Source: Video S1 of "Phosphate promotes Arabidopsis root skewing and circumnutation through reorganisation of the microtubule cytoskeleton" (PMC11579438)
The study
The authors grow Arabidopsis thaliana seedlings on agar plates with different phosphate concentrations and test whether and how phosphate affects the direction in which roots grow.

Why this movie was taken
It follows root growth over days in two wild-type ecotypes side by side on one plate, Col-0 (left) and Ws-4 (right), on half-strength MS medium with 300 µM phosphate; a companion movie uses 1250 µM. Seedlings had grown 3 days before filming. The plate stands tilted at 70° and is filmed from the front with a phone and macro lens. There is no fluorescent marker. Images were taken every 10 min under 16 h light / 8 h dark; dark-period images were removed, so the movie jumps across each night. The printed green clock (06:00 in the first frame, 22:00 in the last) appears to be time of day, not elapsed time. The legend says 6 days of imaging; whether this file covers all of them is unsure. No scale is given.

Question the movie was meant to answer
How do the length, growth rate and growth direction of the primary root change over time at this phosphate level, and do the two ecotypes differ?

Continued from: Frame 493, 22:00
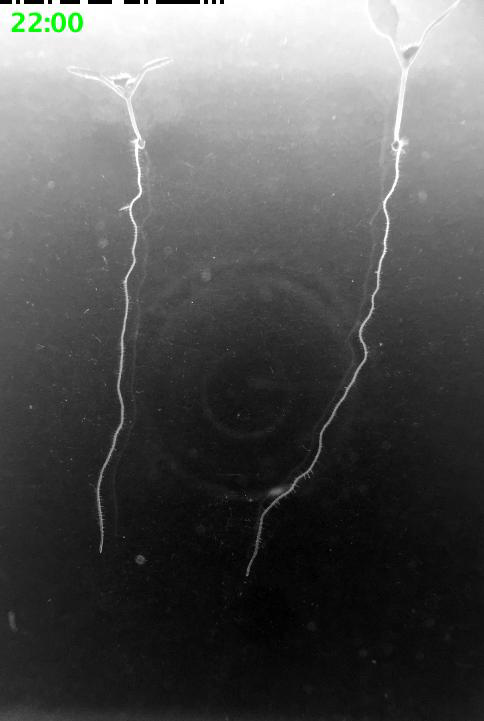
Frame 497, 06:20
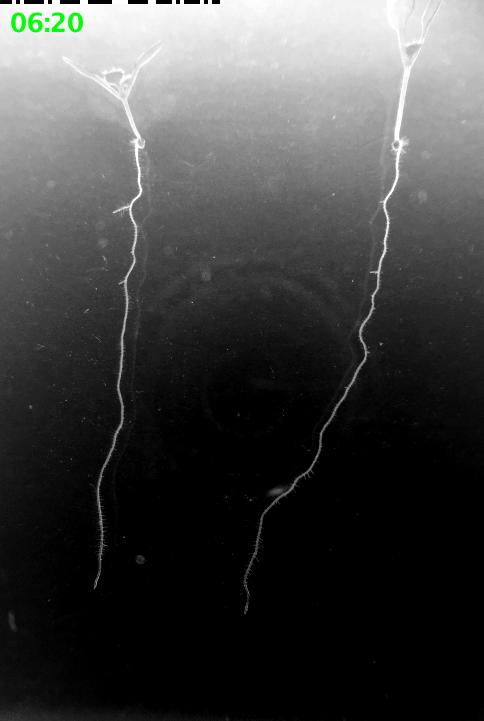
The Ws-4 root corrects its evening drift during the unfilmed night, this time with overshoot. Its new tissue turns down, slants about 15° away from Col-0, then leans back roughly 15° toward it by 06:20. Gravitropic bending is probably competing with contact or twisting in short waves. This correction happened in darkness, so the steepening is not tied to the first hours of light as on the two previous mornings. Col-0 first grows close to vertical, then turns away from Ws-4 and leans 15 to 20° by morning, so both tips again lean to the same side, which is compatible with a shared bias. The tips descend almost equally, and hairs now fringe the tissue made last evening.

Branching is spreading. Col-0's first lateral is about half as long again and looks hairy, a second stub emerges further down, and Ws-4 shows two short laterals, one at an upper bend and a longer one below it. Most of the new stubs sit on the outer side of bends, where other work finds laterals form (PMC4762386).

Cotyledons of both seedlings stand higher, nearly upright in Ws-4, again consistent with daily movement. Probable young true leaves are clearer between Col-0's petioles.

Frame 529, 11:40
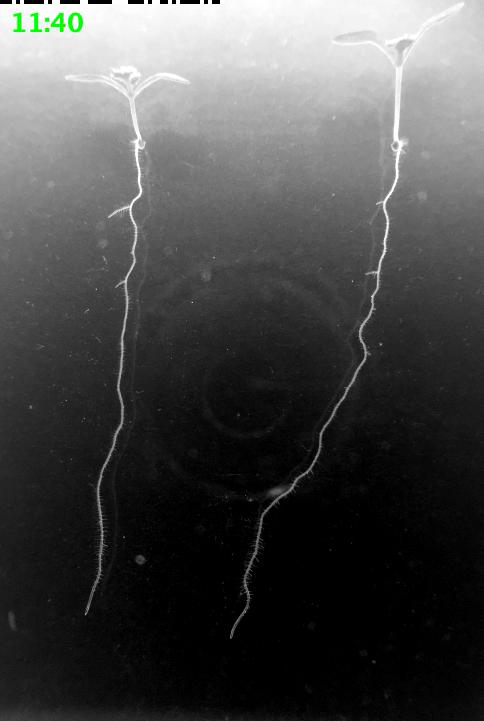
Both primary roots settle into a shared lean, and only late in the morning does Ws-4 begin to correct it. The Ws-4 root slants 30 to 35° toward Col-0 until about 09:40; then its extreme tip steepens, to 15 to 20° from vertical by 11:40. Col-0 leans the same way but only 13 to 18°, and does not correct. The shared direction again suits a common bias, such as contact, epidermal twisting or uneven light, which Col-0 resists better. Ws-4's correction probably reflects slower elongation on the lower flank, as on earlier days, but comes later than on the two mornings when it followed soon after light.

The roots add equal length at a steady pace, so Ws-4's slightly smaller descent again reflects steering. Hairs lengthen on its last small bend as those cells mature.

Laterals grow slowly beside the primary roots: Col-0's oldest lengthens by about a third, its second and Ws-4's two by half or more, and another stub is appearing on Ws-4's opposite side at a large bend.

Cotyledons fall, Col-0's mainly by 09:00 and Ws-4's mostly from 08:10 to 10:50, while both hypocotyls become more upright, repeating the previous morning's movement. Col-0's probable true leaves stand out more clearly between the lowered cotyledons.

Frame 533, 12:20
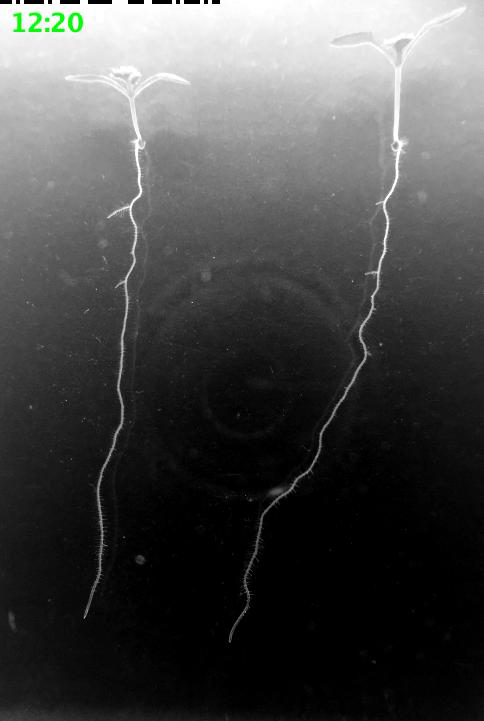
The Ws-4 root keeps bending back toward gravity, ending the lean it held through the morning. Its extreme tip now points about 12° from vertical, a little steeper than at 11:40, while the tissue just behind keeps the roughly 30° slope. The lower flank is probably elongating slightly less as auxin shifts toward it; the bend still spans a short stretch, so circumnutation or touch could contribute. It would be another partial correction within the tilted wave. Col-0 shows no matching turn and keeps its 15 to 20° lean, so the two roots are not steering in step here.

Both tips advance by a similar, small amount, consistent with steady elongation, and no ecotype difference in rate can be read over 40 minutes. The laterals lengthen by no more than the reading error. Ws-4's cotyledons reach marginally farther outward and one lowers slightly, probably blade expansion with the end of the daily descent; Col-0's hold still.

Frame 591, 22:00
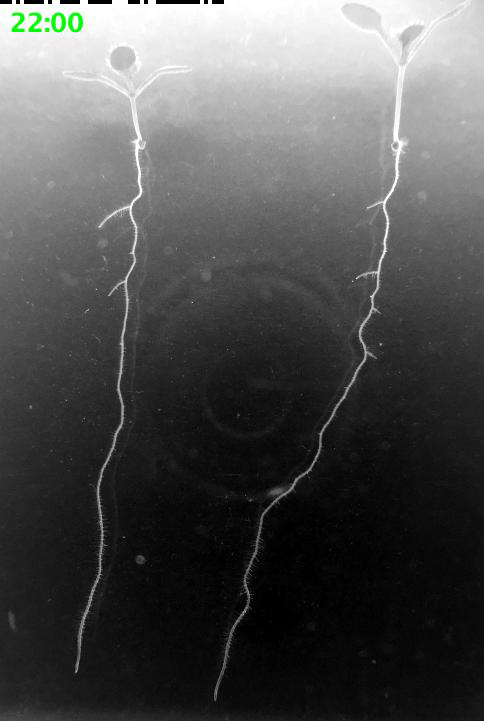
The Ws-4 root completes its correction, then partly loses it again. Its tip stays within about 10° of vertical from about 13:00 to 16:30, then drifts toward Col-0, its new tissue slanting 15 to 20° by 18:30 to 20:00, before the extreme tip steepens to under 10° by 22:00. Col-0 meanwhile steepens to vertical by about 18:30, then leans slightly away again, so the roots do not turn in step. Gravitropic bending probably competes with contact or epidermal twisting in both, less successfully in Ws-4. Over the six filmed days, Ws-4 averages about 18° from vertical and Col-0 about 7°, with only slightly greater descent in Ws-4. Both tips now add similar length at their fastest pace of the movie; one seedling each cannot establish an ecotype effect.

Laterals extend a little faster than in the morning, two clearly lengthening and slanting downward in each seedling. Ws-4 also extends two stubs on its opposite side, both from the outer face of bends.

Col-0's rounded first true leaf rises into view mainly after 17:10, probably by daily leaf movement plus expansion, while a young leaf enlarges between Ws-4's petioles and a Ws-4 cotyledon lifts.

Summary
Each primary root grows from its tip: the meristem supplies cells, these elongate, and any curve is fixed as they mature and form hairs. Direction probably reflects auxin-driven gravitropic bending competing with surface contact, circumnutation or epidermal twisting. No marker here separates these forces.

Both seedlings begin with short, similar roots (day 1, 06:00). Both correct their first lean by about 10:00 and overshoot. Ws-4 gains an early lead by day 3, 07:00, after which the tips descend at nearly equal rates. Ws-4 then leans about 20 to 30° from day 3, 09:00 until day 4, 08:00, is within 10° of vertical by about 09:30, tilts to about 45° that evening, and recovers around midday on day 5. Shallower drift and correction follow through day 6. Col-0 deviates less and usually recovers sooner. Roots also elongate across the unfilmed nights, each night's average pace being lower than that of the next morning.

Laterals emerge from the morning of day 5 in Col-0 and are clear in Ws-4 by day 6, 06:20. Cotyledons enlarge and move daily, and Col-0's first true leaf is clear at 22:00 on day 6.

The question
The movie answers partly. Between day 1, 06:00 and day 6, 22:00, the primary root lengthens about ninefold in Col-0 and elevenfold in Ws-4. Descent also accelerates: comparing the start to day 3, 07:00 with day 5, 15:00 to the end, average pace nearly doubles in Col-0 and rises by about half in Ws-4. "Steady" in my earlier notes holds only over hours. Ws-4 ends about a tenth longer along its path but only about 5% deeper, its rate advantage falling from about 40% on day 1 to under 10% by day 6. From root base to final tip, Ws-4 averages about 18° from vertical and Col-0 about 7°, both toward the same side; the day 4, 10:50 and day 5, 15:00 frames show the divergence. In the companion movie at 1250 µM phosphate, both roots skew to the same side more strongly, Ws-4 about 48° and Col-0 about 17°. This suggests more skew at higher phosphate and a larger response in Ws-4. The ecotype ranking agrees with earlier work, in which Ws skews strongly on tilted agar while Col-0 waves without skewing much (PMC5286820). One seedling per ecotype and plate, with no scale, cannot establish either effect.

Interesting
Most laterals emerge on the outer side of old bends, in Col-0 from day 5 and in Ws-4 by day 6, 22:00. I am moderately sure of the placement, less of the cause: other work finds that bending sets the side on which laterals form rather than clearly increasing their number (PMC4762386). Imaging DR5 or a founder-cell reporter after imposed bends, and mapping many laterals, would test it.

Ws-4 holds its lean for about 23 hours, then corrects, and later repeats this from a steeper angle. Gravity sensing is evidently retained but intermittently opposed or damped. The pattern is clear in this seedling; the mechanism is a guess. Growing roots on vertical plates or inside the agar, reorienting them mid-lean, and imaging epidermal files and auxin reporters would separate contact, twisting and damped response.

Cotyledons repeatedly rise from afternoon into night and fall in the morning, most strongly in Ws-4. Root pace is also lower on average each night than in the following morning, in both seedlings on all five nights, by about 5 to 30%. Both fit a daily rhythm, fairly surely, but light or temperature alone could drive them. Filming under constant light in infrared, with clock mutants, would distinguish these.

